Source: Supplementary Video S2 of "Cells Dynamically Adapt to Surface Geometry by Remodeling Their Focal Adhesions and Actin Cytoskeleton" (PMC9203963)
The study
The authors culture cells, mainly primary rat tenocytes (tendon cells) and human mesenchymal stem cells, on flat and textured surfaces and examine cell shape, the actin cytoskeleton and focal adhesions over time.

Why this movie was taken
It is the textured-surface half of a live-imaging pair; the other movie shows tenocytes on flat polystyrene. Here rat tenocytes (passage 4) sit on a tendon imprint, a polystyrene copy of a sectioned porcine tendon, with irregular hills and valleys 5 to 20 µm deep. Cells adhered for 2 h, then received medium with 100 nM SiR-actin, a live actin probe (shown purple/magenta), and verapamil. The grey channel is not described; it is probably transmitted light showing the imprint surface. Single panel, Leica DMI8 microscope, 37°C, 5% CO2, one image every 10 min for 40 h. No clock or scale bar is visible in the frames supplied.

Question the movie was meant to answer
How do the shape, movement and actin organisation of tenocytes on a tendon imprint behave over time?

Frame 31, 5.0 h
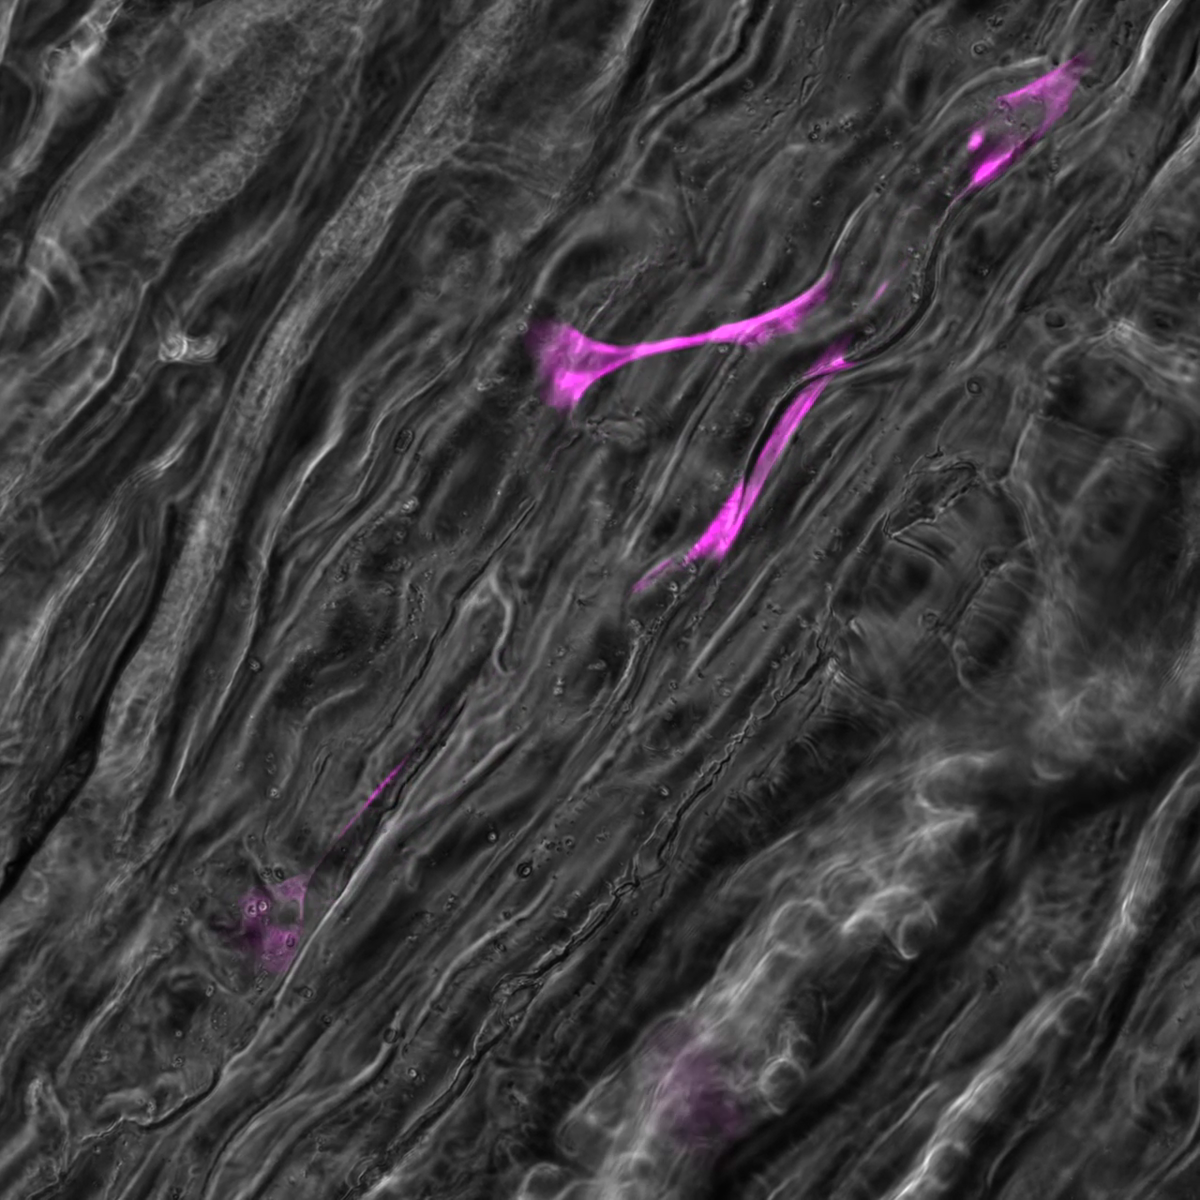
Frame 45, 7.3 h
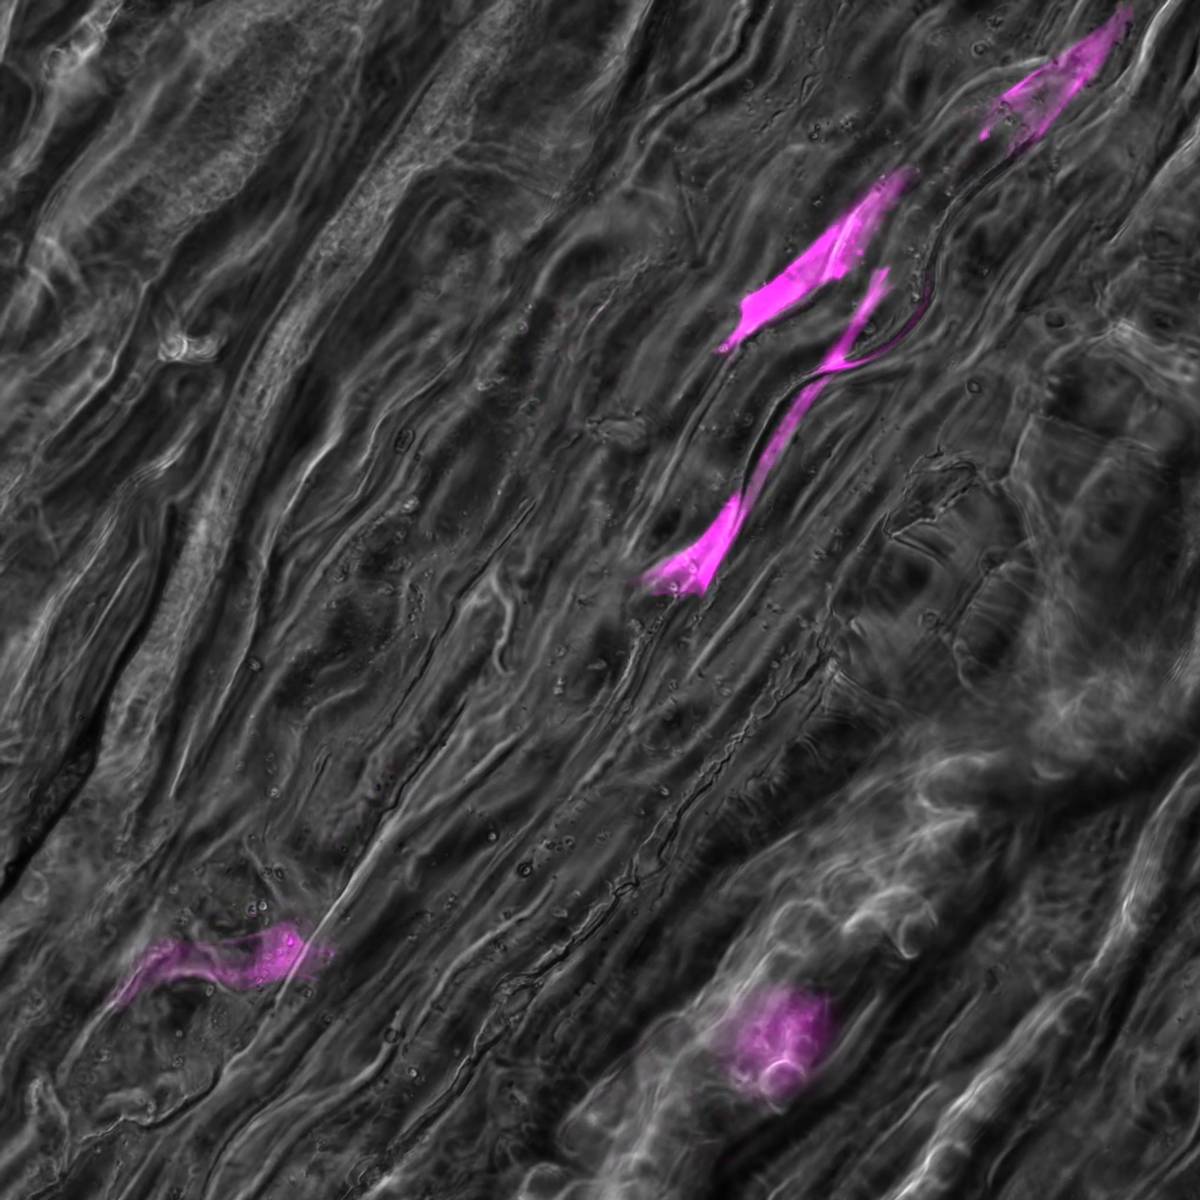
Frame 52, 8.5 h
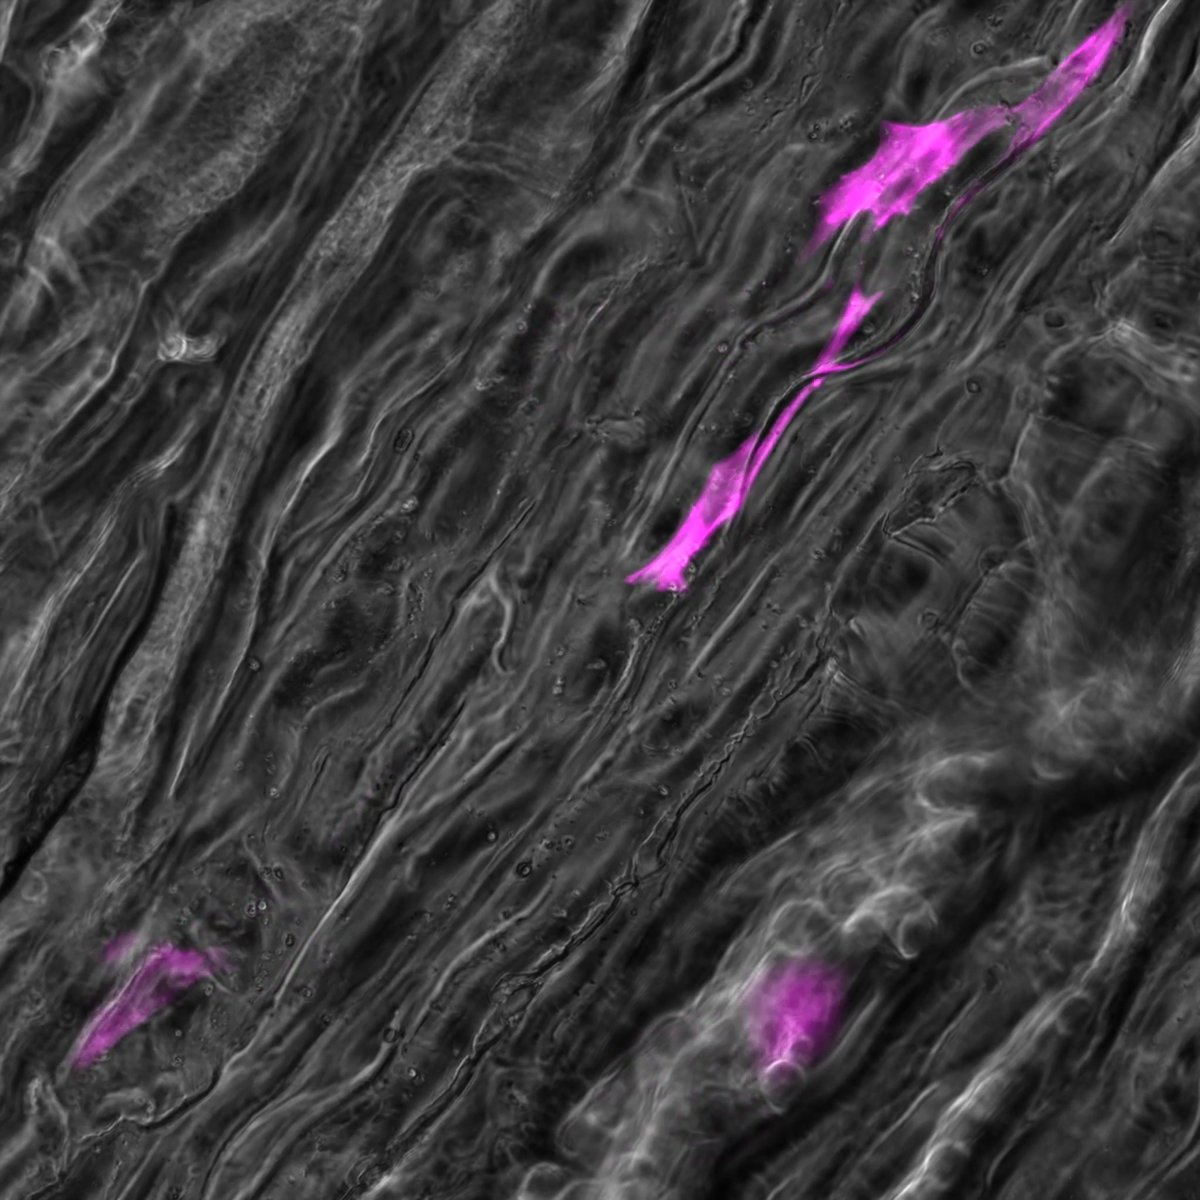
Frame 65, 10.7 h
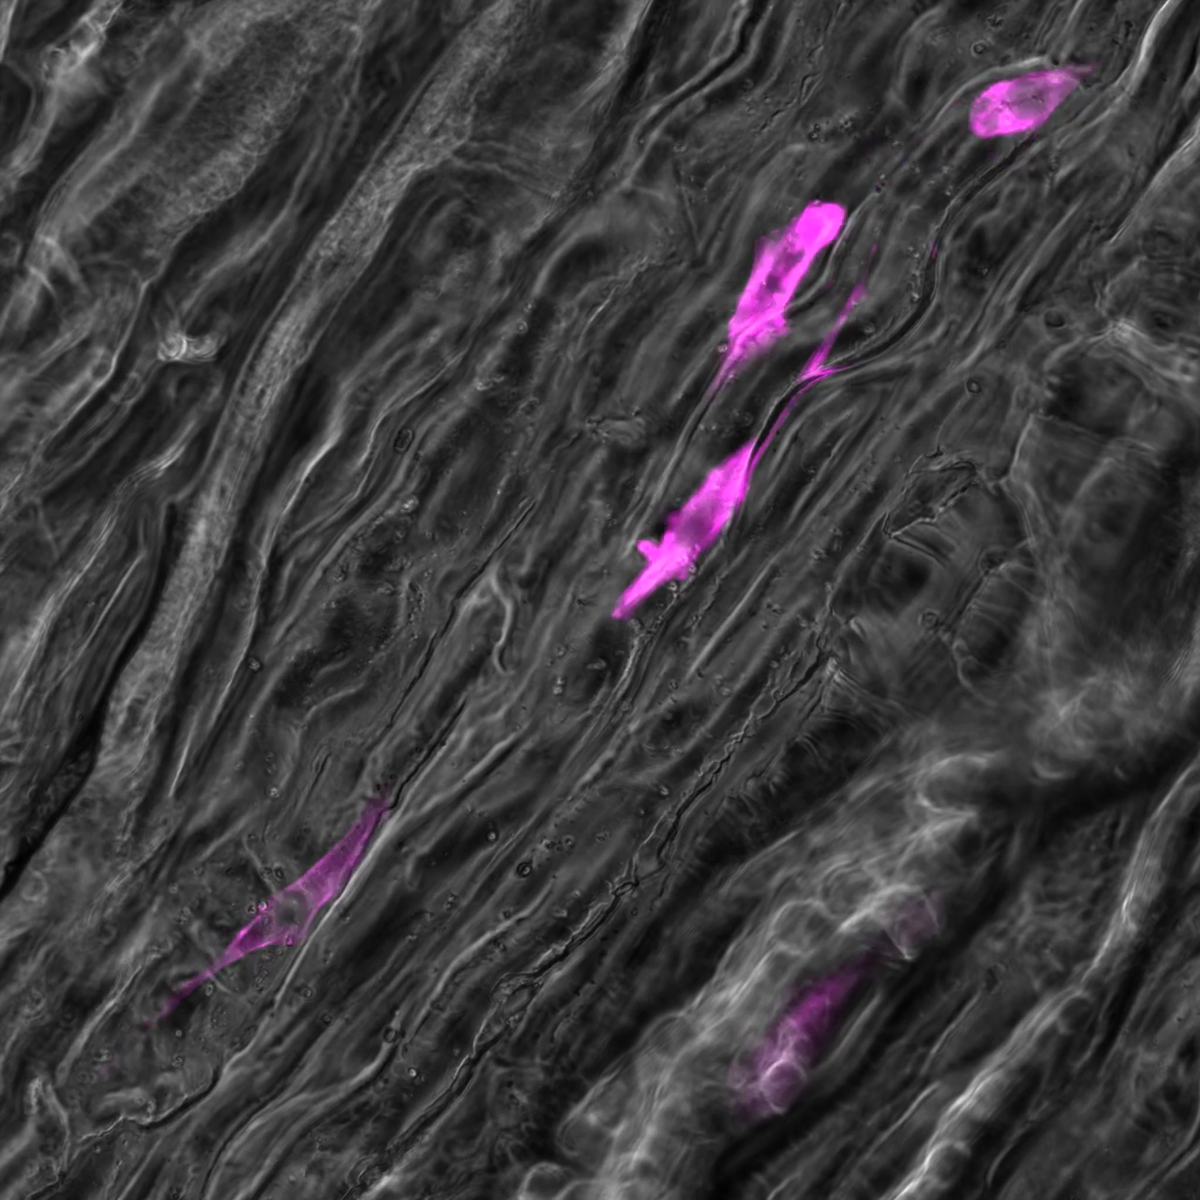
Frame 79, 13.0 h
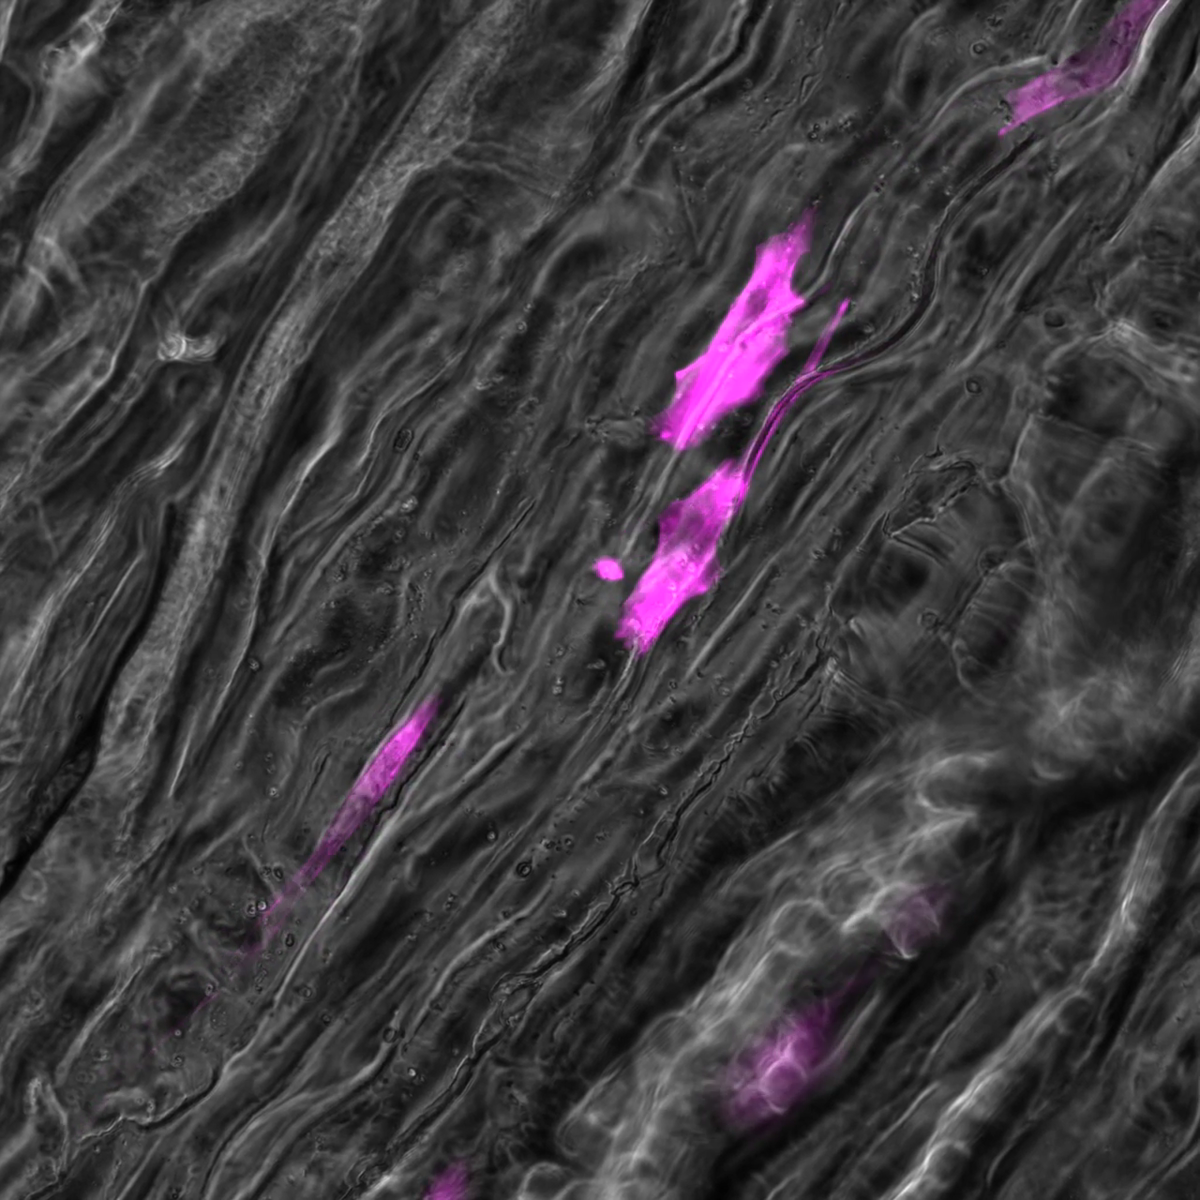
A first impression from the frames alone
One knob on the imprint repeatedly stalls, pins or hosts different tenocytes. Seen: the same fixed knob coincides with several events in different cells. An early actin patch lies beside it at 1.0-2.2 h. The lower front of the realigned cell stops next to it from about 13.7 to 17.0 h. The lower sister puts a foot and then its flank lobe on it at 20.5-22.2 h. That sister's tail later holds bent and blunt beside it at 24-25 h. The upper sister's process reaches it at 25.0-26.2 h, and a faint, rounded daughter sits at it at 27.3-27.7 h. My notes treated these as separate episodes. Inference: a small cross-groove defect may act as a preferred adhesion site or barrier, so point features could shape migration as well as ridge direction. The knob lies in a busy corridor, so chance contact is a real alternative.

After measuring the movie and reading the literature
Repeated cell contacts at one surface bump
Five tendon cells from two family lines touched one small bump on a tendon-copy surface, but other spots nearby were visited and paused at just as much, and a daughter cell passed beside and over the bump at the level where its mother had stopped.

The tests that the claim needs came out against it or cannot be run. A special knob should hold cells more than nearby places do. It does not. Visits are equalled or exceeded at 13-32% of visited positions and contact time at 26-30%. Its three tip pauses are matched by 28% of occupancy-matched corridor windows, and the strongest pause sites are at the ridge bend. The low-threshold pause run missed a visible stall and is not counted. Adhesion staining, knob height and repeats at other knobs are not available.

What is seen is real. A small oval knob lies across the grooves, and actin overlaps it in six intervals between 1.2 and 27.7 h, with little drift. These belong to five cells of two lineages: a bright mother, her two daughters, a dim cell and one of its daughters (followed by eye). The first reader's episodes are all visible, and one more was missed: the dim cell's side process along the knob at about 18.5 h.

As a barrier the knob fails. One of five cells stalls: the mother's front slows from about 11 to 1 px per frame, but also on lines well to the right of the knob, and she stays until she rounds for division. Her daughter then crosses the same level at about 10-12 px per frame. The mother's other end kept extending away, so polarity or preparation for division could explain the stall; this is untested.

A weaker reading, a foothold, is not excluded. Three of five cells lay a foot, process or lobe along the knob, across the grooves. One tail end stayed on it at about 26-26.7 h before jumping free. Only 3-5% of windows have as many off-axis tips, even after the largest episode is removed everywhere. Against this, the number of separate off-axis episodes is not unusual (matched by 11-60% of windows, depending on threshold and definition), the measure was picked after seeing the events, windows overlap, and the dim line passed the knob's level without touching it in three of five passes.

The one other movie is flat and cannot test it. The source paper reports migration along valleys and attachment at about a dozen sites, and nothing read or viewed there analyses a single feature. Opened papers already describe reactions at discontinuities and side protrusions in aligned fibroblasts. What remains is one example in one field of a known kind of discrete anchoring.

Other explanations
1. Knob as a local foothold for off-axis protrusion and tail anchoring (about 17%). For: off-axis processes in 3 of 5 cells; 1 tail end held on it and released; off-axis count rank. Against: measure chosen after seeing the events; windows overlap; number of off-axis episodes is not unusual (matched by 30-60% in a check-22%); 2 lineages; no contact in 3 of 5 passes of the dim line; no adhesion marker.
2. Knob as a barrier (about 3%). For: one front slows near its level. Against: slowing extends well beyond the knob, and the daughter passes.
3. Pre-mitotic or polarity change causing the stall. For: the cell rounds at frames 107-108 and its other end extends away. Against: it stops 4-5 h before rounding. One episode only.
4. Image artefact (under 2%). Small drift, contacts also visible in the grey channel. Kymograph blocks look like compression.

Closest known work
Nearest opened: PMC9203963 (source): same cells and surface, sparse discrete attachment, migration along valleys. Left as new: only one worked example of contacts at one feature over time, without proof that it is special.
PMC7642591 (opened at keyword passages): contact-guidance review; pillars give branched cells and less directional movement, and cells react at lines of discontinuity. Differs: arrays and made patterns, not one knob on a natural imprint.
PMC2995739 (opened at keyword passages): periodontal ligament fibroblasts on continuous and discontinuous nanogrooves are guided, yet grow side filopodia and protrusions perpendicular to the cell axis. Differs: nanoscale, no isolated feature. It cites Hamilton and Brunette 2005 'Gap guidance' (not opened).
PMC10709656, PMC5818059, PMC5617863: title and opening only; groove dimensions, and osteoblasts attempting to phagocytose micropillars.

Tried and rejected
Tests the claim needs:
- Visits and dwell against shifted positions: run, came out against.
- Tip pauses against shifted windows: run, against. The low-threshold run found no pause at the knob despite the visible stall, so it failed its positive control and is discounted; the stricter one found three at the knob and strong hot spots at the ridge bend (about 840,270).
- Barrier test by a second passage of the same lanes: run, against.
- Independence of cells: run by eye, 5 cells from 2 lineages.
- Off-axis protrusion: run, mixed, chosen afterwards.
- Cannot be run here: knob height, adhesion staining at the knob, other similar knobs under traffic, made grooves with and without knobs, other fields.
Failed runs: a check (data type, redone in 23), a check (no output, redone on a crop in 29). Tracking of the lower neighbour was unreliable because components merged and is not used.

